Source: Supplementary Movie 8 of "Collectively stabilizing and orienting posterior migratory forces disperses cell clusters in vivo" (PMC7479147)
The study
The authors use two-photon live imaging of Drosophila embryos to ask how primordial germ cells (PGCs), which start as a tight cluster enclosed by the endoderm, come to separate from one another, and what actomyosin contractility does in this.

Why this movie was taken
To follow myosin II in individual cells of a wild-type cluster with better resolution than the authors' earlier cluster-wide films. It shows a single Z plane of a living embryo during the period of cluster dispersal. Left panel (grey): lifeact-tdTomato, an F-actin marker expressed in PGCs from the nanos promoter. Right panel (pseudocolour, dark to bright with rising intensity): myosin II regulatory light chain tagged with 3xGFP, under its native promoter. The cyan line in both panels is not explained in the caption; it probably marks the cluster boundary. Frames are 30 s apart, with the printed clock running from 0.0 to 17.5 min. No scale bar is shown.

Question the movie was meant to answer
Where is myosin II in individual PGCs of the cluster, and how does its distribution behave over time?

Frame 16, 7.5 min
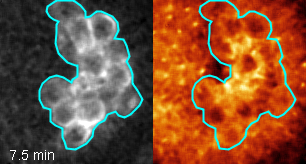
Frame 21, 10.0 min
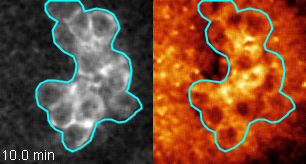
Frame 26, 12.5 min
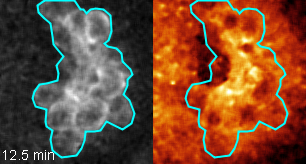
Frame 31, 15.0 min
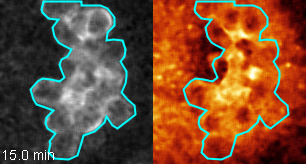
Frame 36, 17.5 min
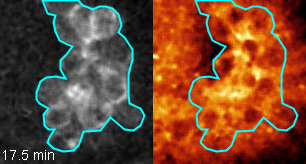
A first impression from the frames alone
PGC F-actin shifts from cell rings and contacts to an interior pool that coincides with myosin. Seen: in the first ten minutes lifeact is brightest on cell rings and cell-cell contacts, often where myosin is weak. From about 12 min a broad lifeact patch builds in the lower left interior, and by 16 to 17.5 min it is the brightest actin in the cluster and overlies the broad myosin pool, while many cell rings are dim. Uniform bleaching would dim both and would not by itself raise the interior relative to the rings. Inference: apposed rears may be consolidating into actomyosin-rich tails, so that actin and motor become coupled late in dispersal. More overlapping cell rears in the plane could mimic this.

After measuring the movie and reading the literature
Actin seems to gather at cluster's middle
In one film of fly germ cells, actin at the middle of the cluster becomes brighter relative to the cell rims, but mostly because the rims dim, and the single optical slice cannot separate real actin gain from crowded membrane moving into view.

The tests that would settle this claim, a membrane-normalised Z stack and single tracked cells, cannot be run on a one-plane film, and my attempt to follow five cell rings failed (0 of 5 usable). What follows is one film.

Fly primordial germ cells leave a rosette by contracting their inward-facing rears. The first reader saw actin leave the rims for an interior pool lying over myosin, and suggested that actin and motor become coupled late.

The relative brightening is there. Lifeact in the pool divided by the cluster mean climbs from 1.18 to 1.87. All 16 of 156 test sites that rose by more than 10% lie close to that pool. Lifeact-myosin correlation rises from 0.52 to 0.68, then eases to 0.63.

But the pool itself only goes from 130 to 158 and back to 151, while the outer six pixels fall from 102 to 66. The whole-interior ratio was already 1.39 in frame 1 and its range in frames 7-20 overlaps the late one. Part of the rim loss is abrupt, as ring profiles blur between frames 21 and 25.

Late coupling did not survive. Correlation is already 0.58-0.69 in the one wild-type film before the endoderm opens; the one tre1 film gives 0.18-0.45. Corrected for depth it hardly changes here (0.49 to 0.54). Sites rich in myosin early did not gain more actin (rho -0.05 and -0.32). None of the three other films measured shows the rise; one of these, Movie 12, is inconclusive.

The paper's Fig. 2 matters most. In all three wild-type clusters shown there, the membrane channel is itself bright at the centre, and in the one shown at three depths only the middle slice has it. A modest change of plane could therefore brighten actin, and perhaps myosin, at the centre without any actin being gained. Those are stills of other embryos, so this is strong but indirect evidence. I put geometry first, at about 55%.

The main rival, about 38%, is the paper's own result: posterior lifeact rises about 1.1-fold in 25 cells from six embryos as the rear shrinks (Fig. 1c), and two of two outlined cells in Movie 3 have actin-rich tails. Both may contribute. Fig. 3i uses this movie for stable myosin.

What is seen is one patch gaining relative brightness. Its cause is untested. The only thing left as new is whether outer cortices lose actin, and I rate that at 5%.

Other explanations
1. Real F-actin rise at contracting rears, as the paper reports (about 38%). For: Fig. 1c, posterior lifeact about 1.1-fold up over 18 min in 25 PGCs from 6 embryos, area down to about 0.6; patch is 1.06-1.21-fold up here; lifeact-rich tails in 2 of 2 cells outlined in Movie 3. Against: no membrane normalisation here, no resolved tail or focus in the patch. It may act together with the first explanation.
2. Transfer of actin from rims to rear with late actin-myosin coupling (about 4%). For: rims dim while pool holds; cortical flow exists in PGCs (PMC9473612). Against: WT pre-EMT rho is already 0.58-0.69; depth-corrected rho hardly changes; early myosin does not predict gain.
3. Bleaching, illumination or display scaling alone (about 3%). Uniform bleaching cannot change a ratio, and saturation is small; uneven bleaching or scattering is not excluded.

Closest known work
PMC7479147 (opened; the source, and nearest). Same: F-actin rises at rears of WT PGCs during dispersal; myosin, RhoA sensor and ROCK are central in WT clusters. Differs: no plot of actin-myosin overlap or rim dimming.
PMC9473612 (opened). Same: rearward cortical flow of actin and myosin II in PGCs. Differs: passages read concern migrating or extracted single PGCs.
PMC2911388, PMC6718686 (not opened; titles and openings only): Tre1 in PGC migration; rear contractility in border cells.
Left as new: only unexplained rim dimming and a rise in overlap in 1 film.

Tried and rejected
Single-ring tracking: 0 of 5 seeds gave a trustworthy trace, not used. First all-site test had NaNs from frames where a disc left the mask; rerun with deeper sites. Selection by choosing the late peak: checked, pool is at the top of 156 sites, so not chance placement, but that says nothing of cause. Uniform bleaching and saturation as causes of the ratio: rejected. Scene cut: frame-to-frame correlation 0.79-0.88, no single break. Movie 12 as a repeat: not counted. My first report put rear contraction ahead of plane effects; the membrane channel in Fig. 2 made me reverse that.

